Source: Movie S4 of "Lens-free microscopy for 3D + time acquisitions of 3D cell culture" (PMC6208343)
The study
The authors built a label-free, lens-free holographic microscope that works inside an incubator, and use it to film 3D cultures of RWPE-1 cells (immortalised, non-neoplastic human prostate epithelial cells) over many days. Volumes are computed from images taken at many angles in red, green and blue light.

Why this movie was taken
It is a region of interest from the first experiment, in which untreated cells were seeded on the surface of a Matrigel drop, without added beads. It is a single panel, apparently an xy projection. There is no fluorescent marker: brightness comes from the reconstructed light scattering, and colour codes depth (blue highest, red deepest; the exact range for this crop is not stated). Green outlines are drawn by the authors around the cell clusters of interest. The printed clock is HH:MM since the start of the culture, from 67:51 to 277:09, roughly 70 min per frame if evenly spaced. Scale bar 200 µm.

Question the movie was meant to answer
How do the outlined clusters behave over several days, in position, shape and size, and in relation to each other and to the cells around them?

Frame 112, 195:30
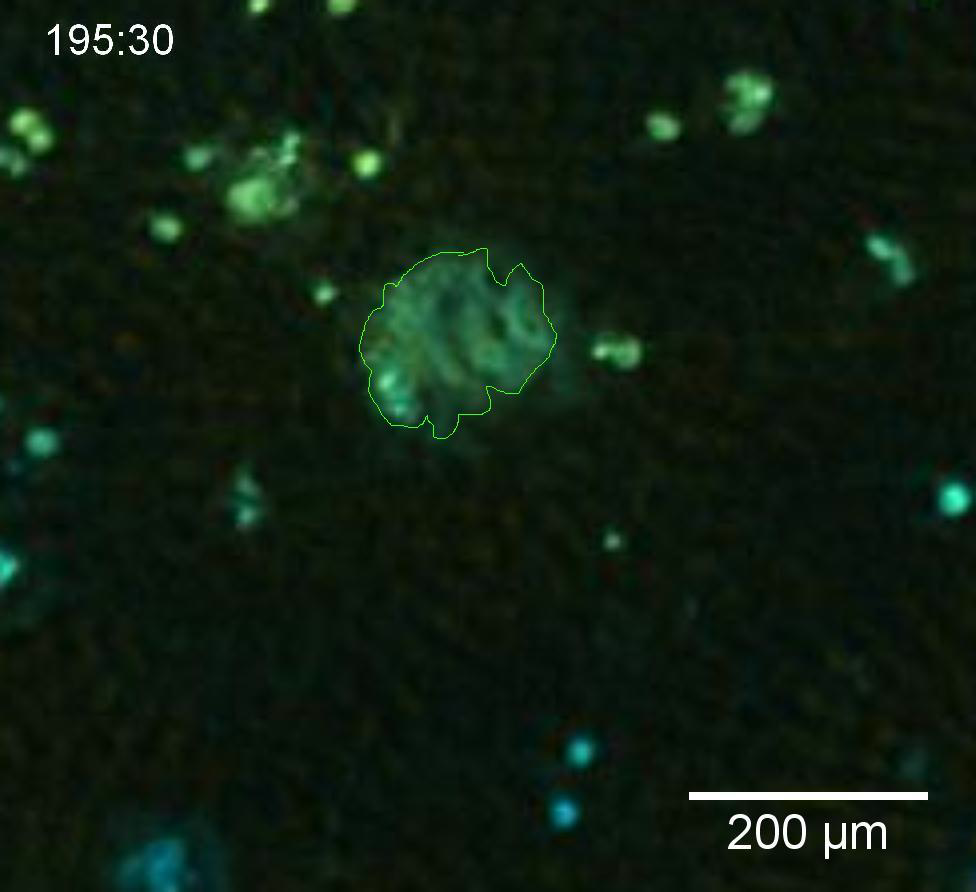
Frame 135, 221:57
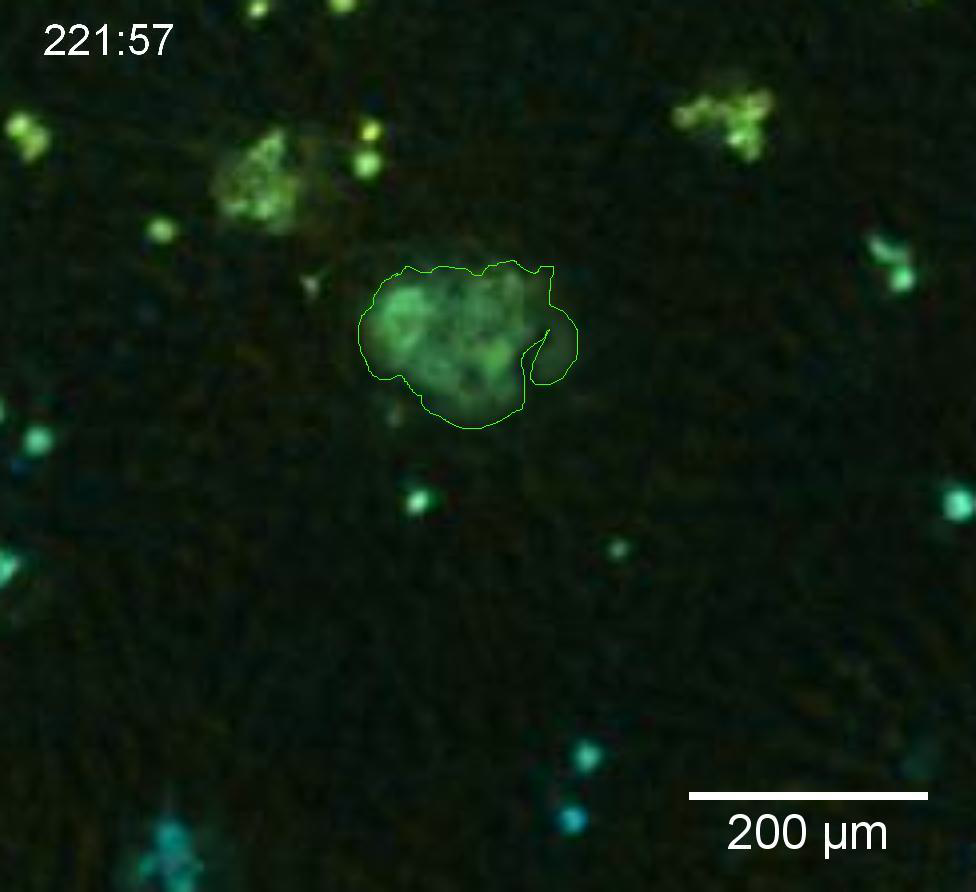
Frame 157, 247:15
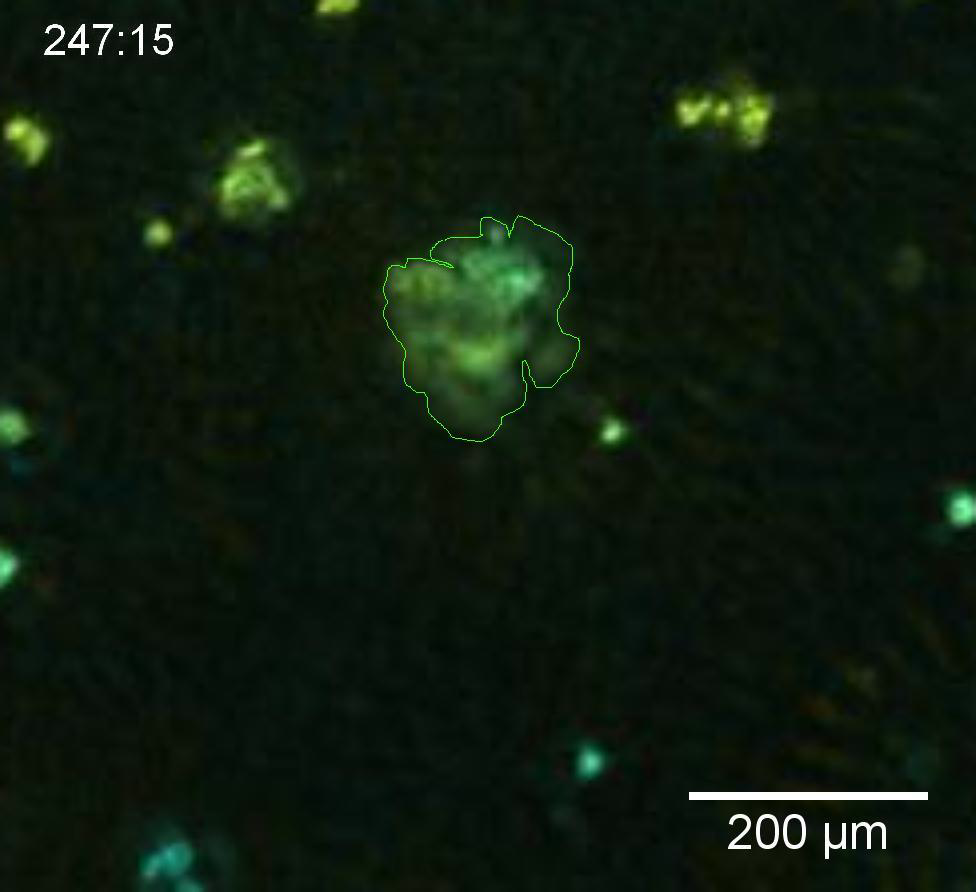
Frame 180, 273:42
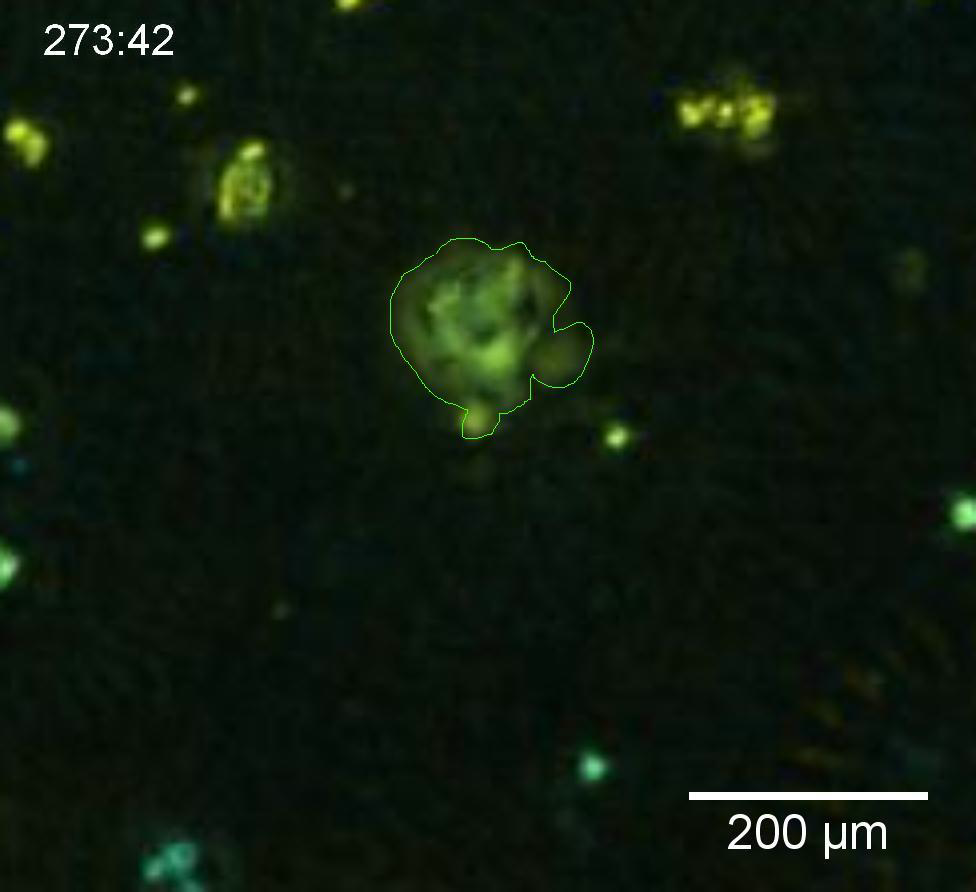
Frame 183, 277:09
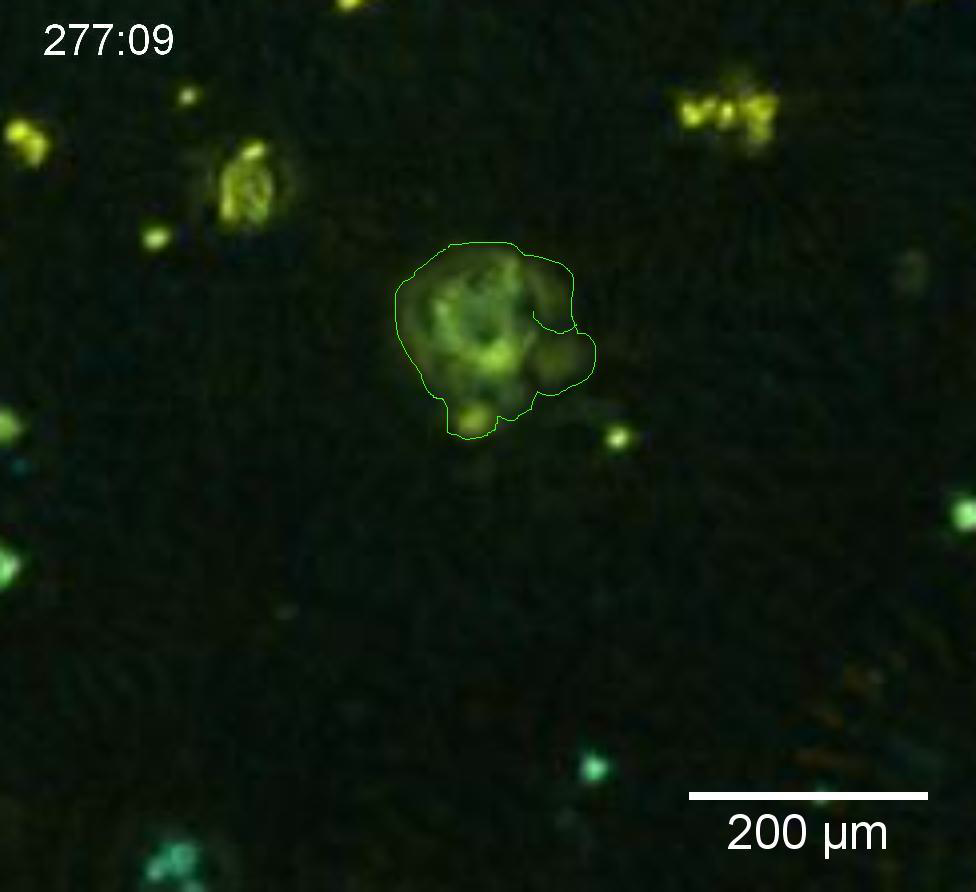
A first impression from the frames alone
Higher-lying cells appear to circulate over a deeper domain that stays fixed. In the sampled frames the bluer (higher) patch sits at the lower-left margin near 217 h, at the left near 229 h, upper left near 235 h, top near 240 h and upper right near 247-253 h. That is a one-way clockwise progression in the view. Over the same period a yellower (deeper) bright spot and the smooth side bud keep nearly the same place. Whole-cluster rotation would carry these landmarks round too, so the frames suggest one layer shearing over a pinned base. Coherent rotation is known in other epithelial acini (established knowledge), but differential rotation of an upper layer over an anchored one would be a distinct state. It could explain how the tissue stops travelling without its cells stopping. The sequence is coarse and crosses the 232:18-233:27 disturbance, and the patch moves less regularly afterwards, so unrelated patches rising in turn could mimic it. The late swing of the lobe (263-265 h) may be a further, abrupt slip of the same layer.

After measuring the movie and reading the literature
Upper cell patch does not circle the cluster
In one large clump of prostate cells the highest patch does appear at successive places round the rim, but its main move is a single-frame switch near a medium change, and it later swings back, so cells are not seen circling over a fixed base.

The question was whether the higher cells of one merged prostate aggregate travel steadily round it between 217 and 265 h over a deeper domain that stays put. Slice-by-slice tracking, the direct test, cannot be run: the movie is a colour-coded projection. What follows concerns one cluster.

The reader's snapshots are right. The highest tissue lies lower-left near 217 h, left near 230 h and upper right from about 234 h. The deep bright spot and the side bud stay, moving no more than cells embedded in the gel.

The path between snapshots is not steady. The height pattern drifts clockwise by 86° to frame 144, partly with weak contrast. It then turns 134° in one frame (232:18 to 233:27), the largest change among 57 steps, while four reference objects keep their colour to within 0.02. The paper marks a medium change at 234 h (Fig. 2e); cause is untested. Afterwards the pattern stalls for about 18 h and then turns back by 57°.

Following tissue by optical flow gives the same answer. Points on the high patch at frame 139 remain on the left by 152 and are then low. The method would have seen circulation: added rotations of 91° and 130° over the same frames are recovered as 89° and 122°. It could not see a very fast slip within the single step 144-145, although the inner texture still correlates 0.76 in place across it.

Some measurements favour the reader. Within shorter spans (139-144, 146-161, 161-170) tissue does carry the high patch, and the upper half turns more than the lower. The part that becomes highest after the switch was already fairly high one frame earlier (73rd percentile). So the upper part moves over a still base, but as a lobe: right by about 27 µm, then left by about 36 µm. Speed follows distance from the fixed spot at least as well as height, so a free end swinging from an anchored region suffices; that is inference. The change at 263-265 h is a reshaping of this lobe.

Neither of two S3 clusters shows steady circulation, though that test is noisy. The passages and figures read in the source report no internal motion. The nearest paper opened finds persistent rotation in small round colonies and its suppression in large irregular merged ones, in line with this cluster. The circulating-layer reading is not supported.

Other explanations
1. Upper layer circulating over a pinned base. For: sampled positions, fixed deep spot, upper half moving more than lower, slow clockwise drift of tissue at about -22° for each half-day to day. Against: the 134° step, 18 h stall, reversal, tracers that fail to follow. Probability 0.06.

2. Abrupt slip of the upper layer at the medium change. For: timing; flow cannot recover 134° in one step. Against: it would need about 100 µm/h, and inner texture still correlates 0.76 at zero shift across the step. Probability 0.04.

3. Rigid rotation of the whole cluster. Against: deep spot and bud fixed; lower half turns about 0° over 146-171. Below 0.02.

4. Colour or optical artefact. For: colour is a column-averaged depth at 3.34 x 3.34 x 5.32 µm voxels from tilted views, so a column can look high because deeper scatter dims. Against as a full account: outline and texture move at 162-173 and references are steady at the switch. Probability 0.08.

5. Gel sinking or slope. Explains the global yellowing, shared by references, not the pattern within the cluster.

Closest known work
PMC9943890 (passages opened) is nearest: T84 colonies, where small round clusters rotate persistently in one direction and large irregular merged clusters do not. Same: a large merged cluster without persistent rotation. Different: free 2D colonies of another cell type.

PMC12714399 (passages opened): epithelial cysts in rotational or invasive, protrusive migration. Same theme; no upper layer over an anchored base in the passages read.

PMC4686989 (passages opened): model of confined monolayers with solid-like or sheared fluid-like rotation. Shear within a rotating epithelium is known there, by radius in 2D, not by height.

PMC6208343 (source): opened, no internal motion reported in the passages read.

PMC2373504 and PMC3277511 are leads only; neither is in the open collection.

Left as new: at most one lobe swinging to and fro over a still deep region, in one cluster.

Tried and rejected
Polar texture correlation: its rotation control was built wrongly, so its angular shifts are not used; only the zero-shift correlation is quoted. Replaced by optical flow, which recovers imposed 3-10° within 0.15° and underestimates 15-20° by 0.5-4°. The multi-step tracer control overshoots over 131-144 (-116 for -91 imposed plus -22 own turn), which is consistent once the tissue's own turn is added. Net winding is noisy (sum of absolute steps about 1700° in S4 and both S3 clusters) and is not used. S5 segmentation unusable. Frames 153-154 are near-duplicates.

